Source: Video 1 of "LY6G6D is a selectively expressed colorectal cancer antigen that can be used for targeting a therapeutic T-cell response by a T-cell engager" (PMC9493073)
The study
The authors make a bispecific antibody (TcE) that binds LY6G6D on tumour cells and CD3 on T cells, and test how it acts on cells with and without LY6G6D, in culture, in patient tumour slices and in mice.

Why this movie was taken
It belongs to the 3D spheroid experiments, meant to be closer to real tumours than flat cultures. Human colon line NCM460D (LY6G6D-negative) carries GFP (green); human colorectal cancer line LS1034 (LY6G6D-positive) is unlabelled. Green is overlaid on transmitted light. Spheroids formed for three days in low-attachment wells before human PBMCs (blood immune cells, including T cells) and treatment were added; imaging was by IncuCyte. Four panels: top row, NCM460D alone; bottom row, NCM460D plus LS1034 (1:1). Left column, control; right column, 10 nM LY6G6D/CD3 TcE. The text does not say exactly what the control wells contain, including whether PBMCs are present. Printed clock: 0 to 6 d 12 h. Scale bars are printed, but too small to read reliably.

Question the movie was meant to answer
What happens over time to the green LY6G6D-negative cells, alone or mixed with LY6G6D-positive cells, with and without the TcE?

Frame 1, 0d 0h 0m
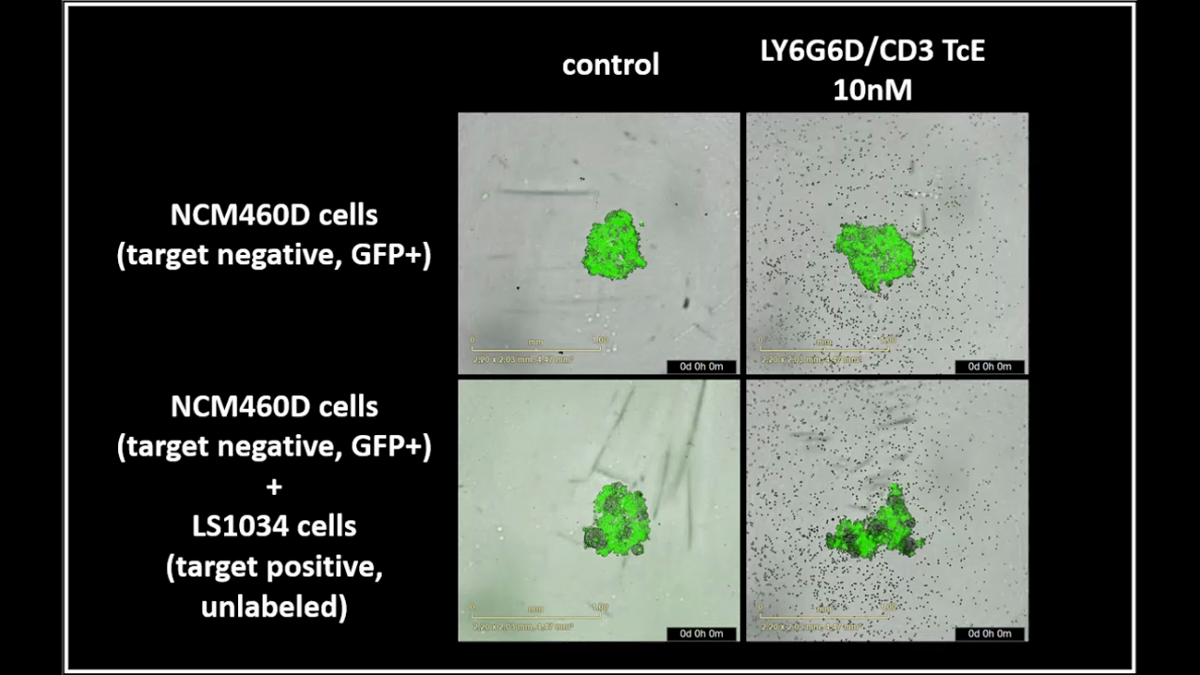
Four spheroids of human colon cells, formed over three days in low-attachment wells, are intact at the start of a test of how far T-cell killing spreads. A T-cell engager ties CD3 on a T cell to LY6G6D on a tumour cell. In other work, such bridging triggers the T cell without its receptor recognising the target, so it releases perforin, granzymes and cytokines such as IFN-γ. NCM460D cells lack LY6G6D and should not be bridged. If they die only when mixed with LS1034, that would point to bystander damage from T cells activated on their neighbours.

The NCM460D cells are alive enough to hold bright GFP throughout the single-line spheroids. In the mixed spheroids, the two lines have partly sorted: LS1034 probably forms the compact, rounded GFP-negative nests, several of them bulging from the edge, with NCM460D packed between them. The mixed spheroid that receives TcE starts out more irregular and elongated than its control, so its shape alone cannot be credited to treatment.

Small single cells, almost certainly PBMCs, lie scattered around both TcE-treated spheroids and have not gathered on them. The control wells show almost none, so these controls may lack immune cells as well as TcE, and would then report mainly undisturbed spheroid growth.

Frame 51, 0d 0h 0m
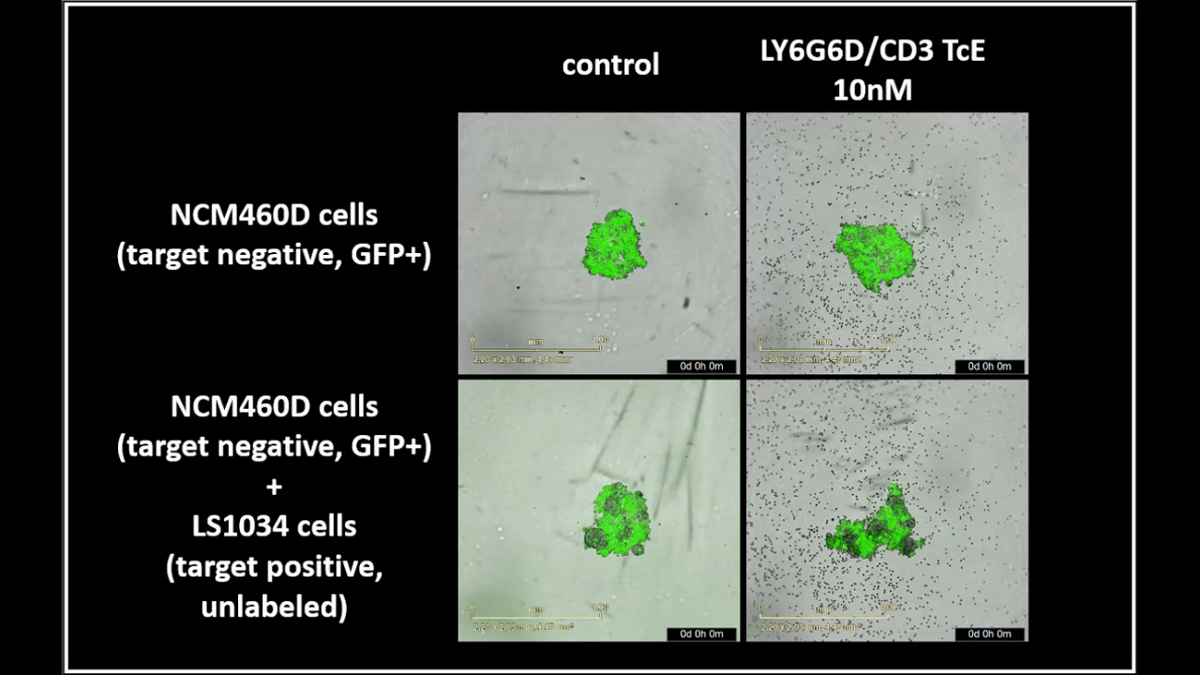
The spheroids and the immune cells have not changed, because no experimental time has passed: the clock still reads 0d 0h 0m in all four wells, and every NCM460D region, LS1034 nest and scattered PBMC sits where it was. This stillness therefore says nothing about whether T cells are slow to engage or whether the TcE is active.

It does fix the baseline. Any later loss of GFP has to be judged against each spheroid's own starting area, since the TcE-treated mixed spheroid begins as a more irregular mass than its control. GFP also reports only NCM460D; killing of the unlabelled LS1034 cells would have to be read from the break-up of their nests in transmitted light.

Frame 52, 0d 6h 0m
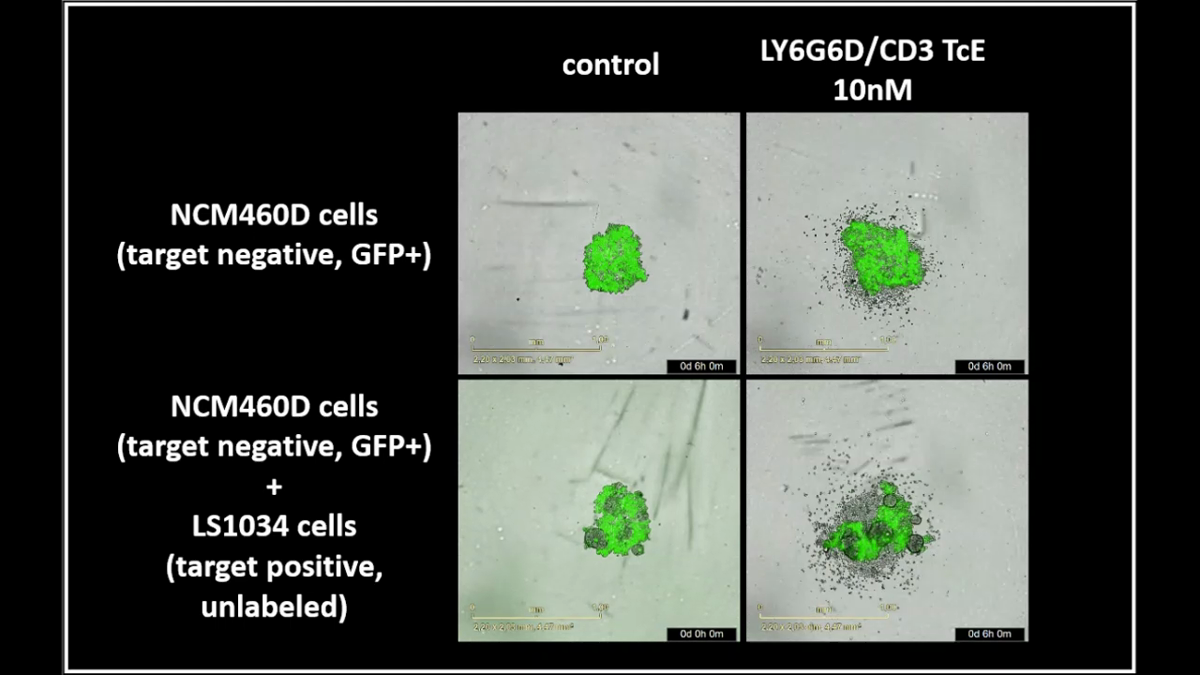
The PBMCs have left the surrounding well floor and collected around both TcE-treated spheroids within 6 h, forming crowded sheets against the tumour cells, including in the concave flank of the mixed spheroid. Because they gather around target-negative NCM460D too, LY6G6D bridging cannot be the main cause. If these low-attachment wells are round-bottomed, as is usual for spheroids, the cells probably settled and rolled to the lowest point, perhaps helped by crawling or chemokines. Either way, T cells now lie within reach of their targets.

Contact has not yet become visible killing: NCM460D cells keep bright GFP in both treated wells, and the LS1034 nests remain intact, with rounder, sharper outlines. In other work, T cells need hours of engager signalling to activate fully, so little loss is expected yet.

The untreated NCM460D spheroid has rounded up slightly, probably through cell–cell adhesion and cortical tension. The mixed control still reads 0 h, so it offers no time-matched comparison.

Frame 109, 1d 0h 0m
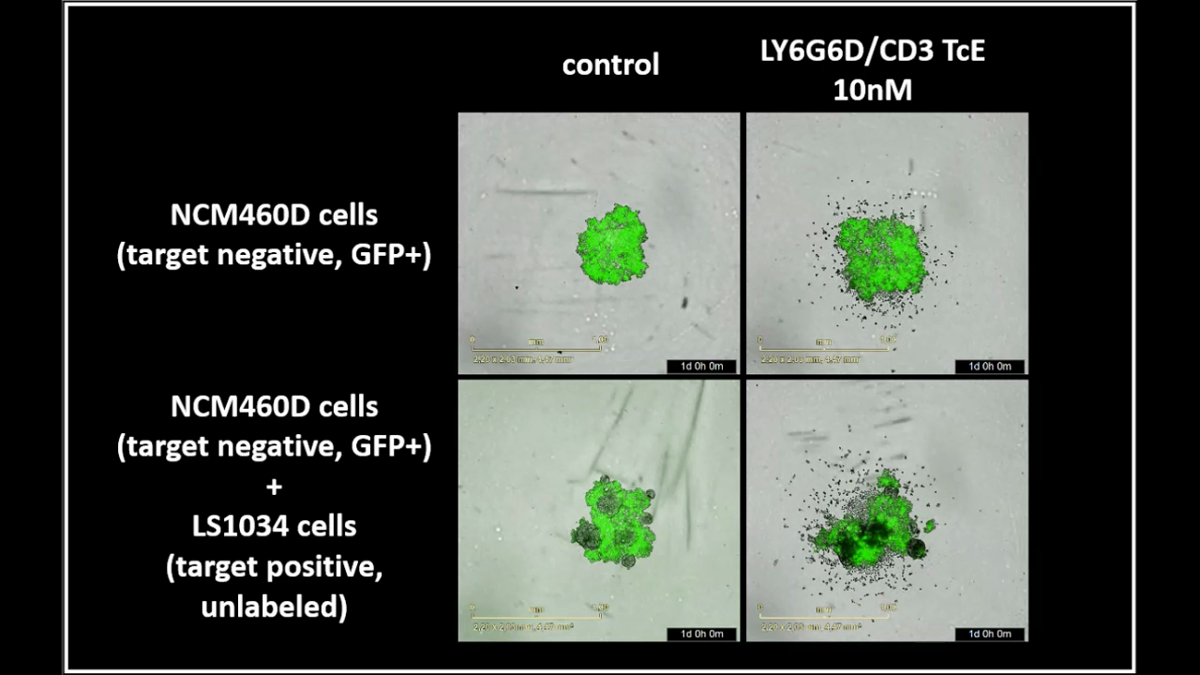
T cells have probably begun to act on the LS1034 cells. In the mixed spheroid with TcE, their nests start to darken by about 12 h and several are clearly opaque by 18 h; by 24 h the central nests have lost their crisp outlines, while the large marginal nest is darker but still a sharply bounded ball. Nests in the mixed control, now time-matched, stay translucent. T cells piling onto or into the nests, or dying LS1034 cells condensing and scattering more light, would look alike, so LS1034 death is not yet shown. The lag fits T cells needing hours to activate and deliver granules.

Most NCM460D cells still hold GFP: their GFP-positive area grows by about a quarter between 6 and 24 h, as in the mixed control. The signal is patchier around the darkest nests, which could be early bystander damage, displacement, or opaque tissue masking the GFP. A small GFP-positive clump has also come away beside the marginal nest by 18 h, suggesting locally weakened adhesion.

The NCM460D-only spheroid with TcE keeps its GFP and fills out despite adjacent PBMCs, so contact without target causes no evident killing yet. Both controls enlarge, consistent with growth.

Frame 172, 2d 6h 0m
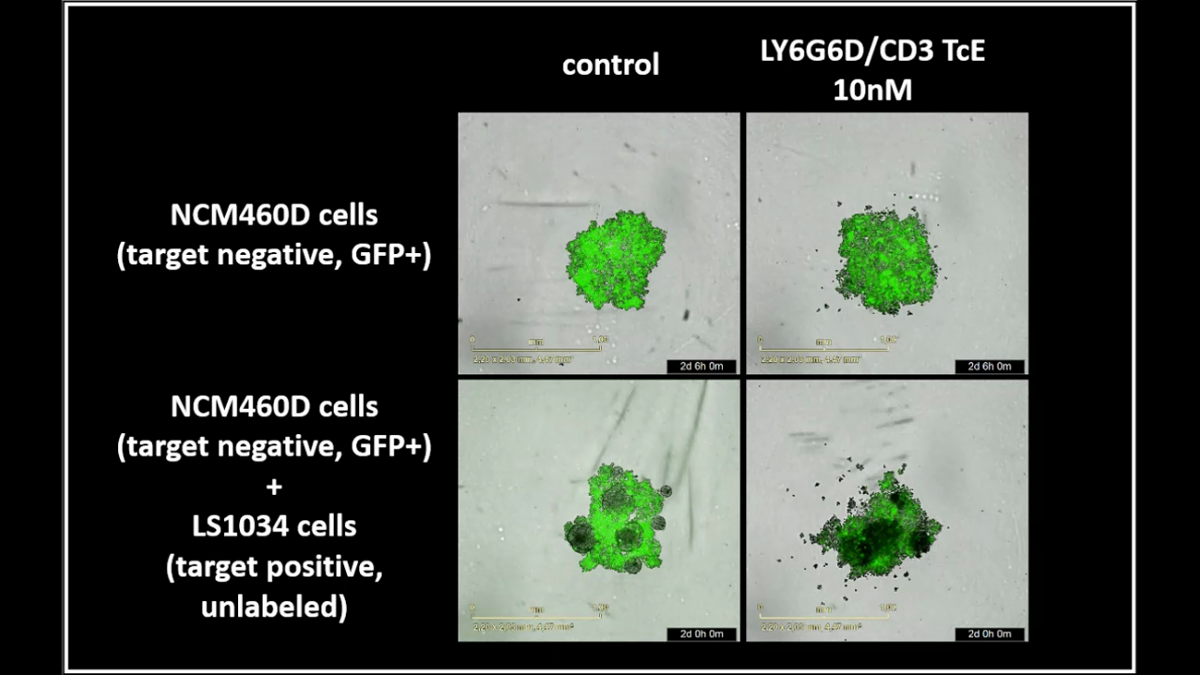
NCM460D cells in the mixed, TcE-treated spheroid are now probably being harmed although the TcE cannot tether T cells to them. From about 1 d 12 h their GFP dims and breaks up; by 2 d the brightly fluorescent area is about half its 1 d value, while the area with any GFP has hardly changed, so many cells are fading in place rather than leaving. The dulling reaches areas beyond the original nests. The central nests have merged into one dark mass, and the marginal nest, still bounded at 1 d, has become a ragged dark patch. T cells activated on LS1034 probably release IFN-γ and TNF; in other engager cultures these raise ICAM-1 and Fas on target-negative neighbours, helping T cells kill them (PMC5570333), or injure them without T-cell contact (PMC11967296). Opaque debris and overlying immune cells could still mask some GFP.

NCM460D alone with TcE and PBMCs keeps broad, though slightly mottled, GFP and widens its GFP area by about a third, so the strong loss appears to need LS1034. Its control widens by about two thirds; with one spheroid each, mild restraint by immune cells cannot be told from well-to-well variation. Loose PBMCs thin out and clump in both treated wells, so clumping alone does not demonstrate target-driven activation.

Control spheroids keep growing. Their LS1034 nests enlarge and darken somewhat while staying sharply bounded, so darkening alone is weak evidence of killing. The mixed wells read 2 d 0 h, 6 h behind the others.

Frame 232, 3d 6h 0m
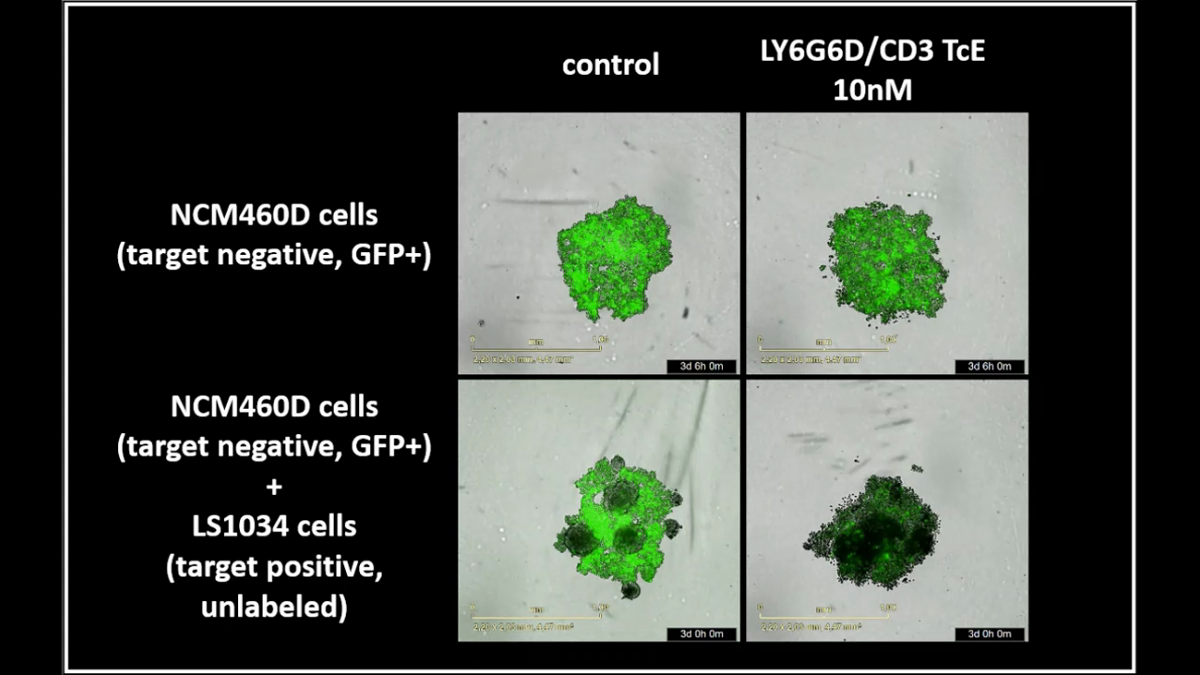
Bystander loss of NCM460D cells has probably spread through most of the mixed, TcE-treated spheroid. Over this day GFP fades steadily rather than abruptly, including in the outer lobe that was still bright at 2 d: almost no strongly fluorescent area remains by 3 d, and the summed signal is down by about two fifths, leaving faint patches and isolated brighter spots that may be survivors. Gradual spread fits cytokines, death-ligand contact and granule leakage accumulating from T cells activated on LS1034, but the frames cannot say which dominates.

Loose dark clusters around this spheroid largely disappear as a granular, opaque rim builds up, so the mass becomes fuller and rounder instead of shrinking, its area rising by about a third. The rim is probably activated, perhaps proliferating, T cells mixed with debris; it could also mask some GFP, so the loss may be overestimated.

NCM460D alone with TcE keeps widespread, mottled GFP and spreads by nearly a third despite attached immune clusters, only a little less than its control, strengthening the case that LS1034 is needed. In the mixed control, NCM460D keeps expanding and stays bright, and LS1034 nests stay sharply bounded, some bulging further outward as they grow.

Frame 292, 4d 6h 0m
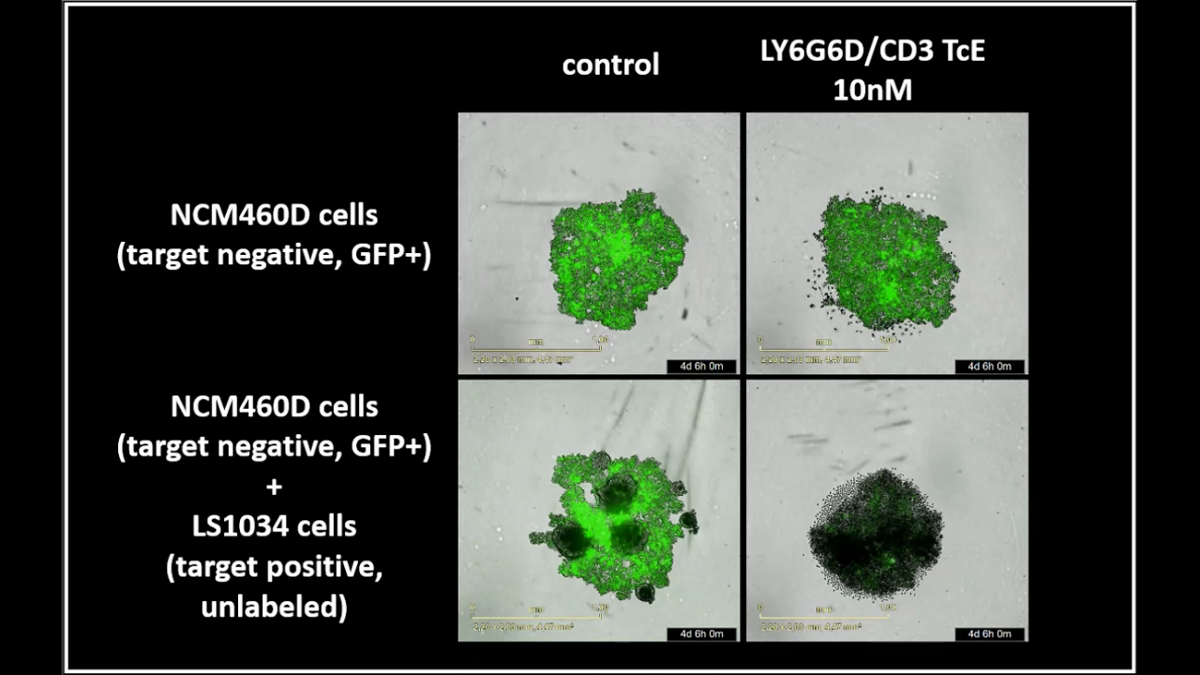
T cells activated on LS1034 have probably multiplied in the mixed, TcE-treated spheroid. From about 3 d 12 h its ragged edge fills in, and by 4 d 6 h a broad, rounded halo of small, separate cells surrounds the dark core, the whole mass having widened in area by nearly 30% since 3 d. Few loose cells remained nearby to supply it, so gathering alone explains it poorly. In other work, engager plus its target drives T-cell division within three days while engager alone does not (PMC8120215). T cells leaving the packed core, loosened tumour cells and debris could also contribute.

NCM460D cells are now down to faint traces and a few bright spots, with only about a tenth of the peak GFP signal left. GFP is also weak in the thinner, grainy areas, where masking should be less, so real bystander loss is more likely, though the core remains unreadable.

NCM460D alone with TcE keeps growing and holds GFP while single immune cells loosen around its margin without building a comparable halo. Its untreated control is now similarly mottled, so mottling is not a sign of immune damage and probably reflects the spheroid spreading thinner.

In the mixed control, LS1034 nests become denser and one marginal nest protrudes further, while NCM460D stays bright.

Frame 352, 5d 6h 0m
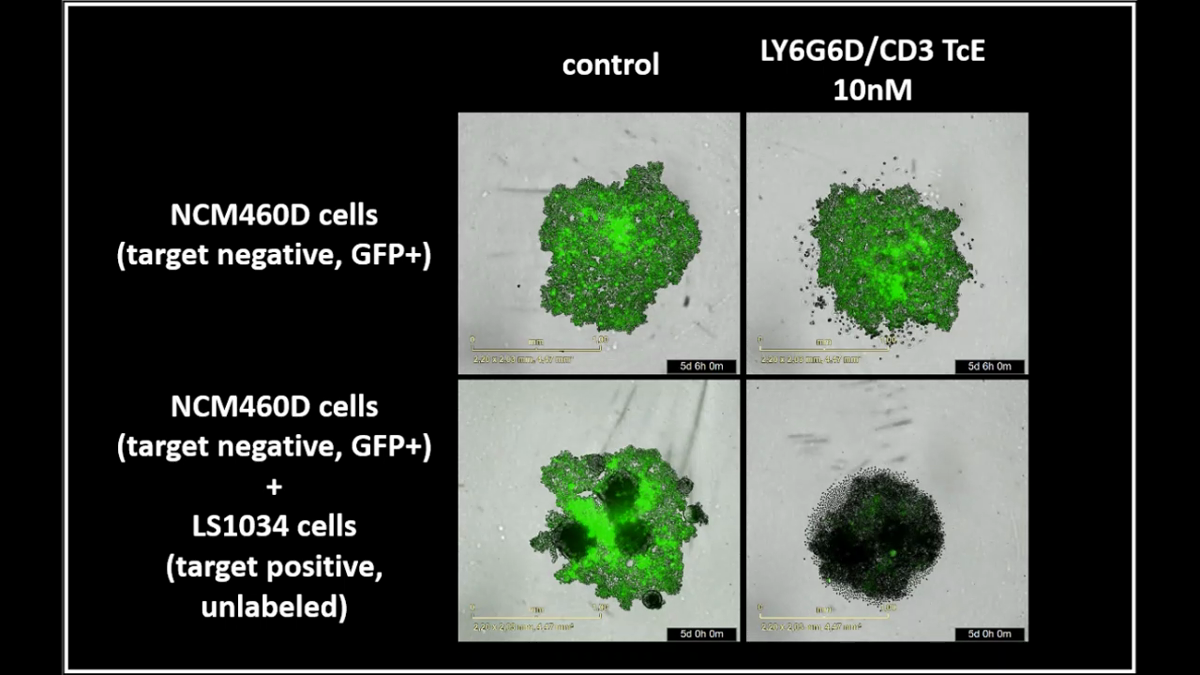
The attack in the mixed, TcE-treated spheroid has probably reached a late, slower phase. NCM460D GFP falls a little further, to faint specks and one compact bright spot that may be a surviving cluster, and no regrowth is visible. The halo of small cells evens into a rounder outline but hardly widens, so net T-cell expansion has probably slowed. Loss of LS1034 targets would remove the CD3 stimulus; nutrient limits or T-cell death could do the same, and proliferation within the opaque mass would be hidden.

NCM460D alone with TcE still enlarges and keeps its GFP while separate immune cells stay at its margin, so five days of TcE and PBMCs have not produced comparable loss without LS1034. Its untreated control expands somewhat more; mild nonspecific restraint or well-to-well variation could explain that.

In the mixed control, NCM460D cells expand and narrow the gap beside one LS1034 nest, so coexistence with LS1034 alone does not eliminate them. The mixed wells read 5 d 0 h.

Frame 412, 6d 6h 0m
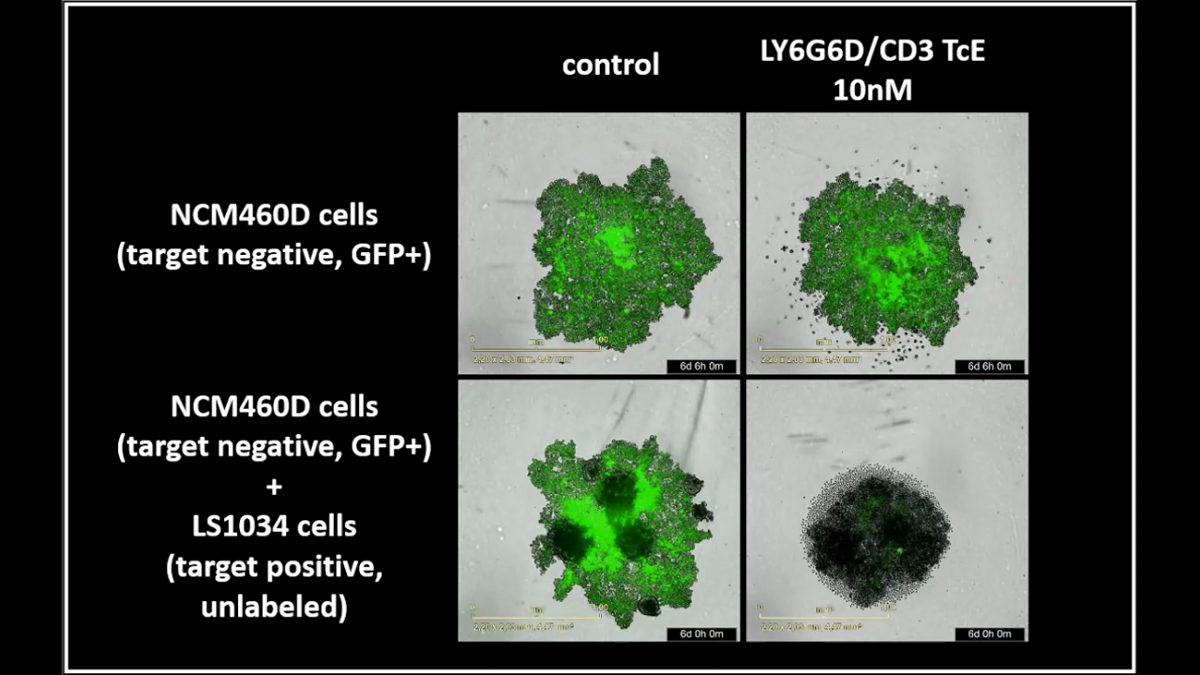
The mixed, TcE-treated spheroid has reorganised without clear recovery of NCM460D. By 5 d 18 h its dark core becomes more lobed and separates from a paler, loose layer of small cells, widest along one side, while its overall width barely changes. The dying tumour tissue and debris have probably compacted while T cells remain outside; if LS1034 targets have become scarce, the TcE would hold fewer T cells against the core, though unlabelled survivors could still hide inside it. Redistribution of immune cells would look similar. NCM460D keeps only faint GFP patches with no net rise in signal. Its compact bright spot, about 50 µm across, neither grows nor fades, so it may be a small surviving cluster that is not expanding.

NCM460D alone with TcE still grows and holds GFP, while immune cells scatter farther from its margin, as expected without a target to hold them. Its control also enlarges. In the mixed control, NCM460D spreads outward around LS1034 nests that remain discrete, although bright GFP-positive cells now overlap the edges of the inner ones. Together the wells support LS1034-dependent bystander loss, although without a confirmed PBMC-only control, the TcE's own contribution is not isolated here. The mixed wells read 6 d 0 h.

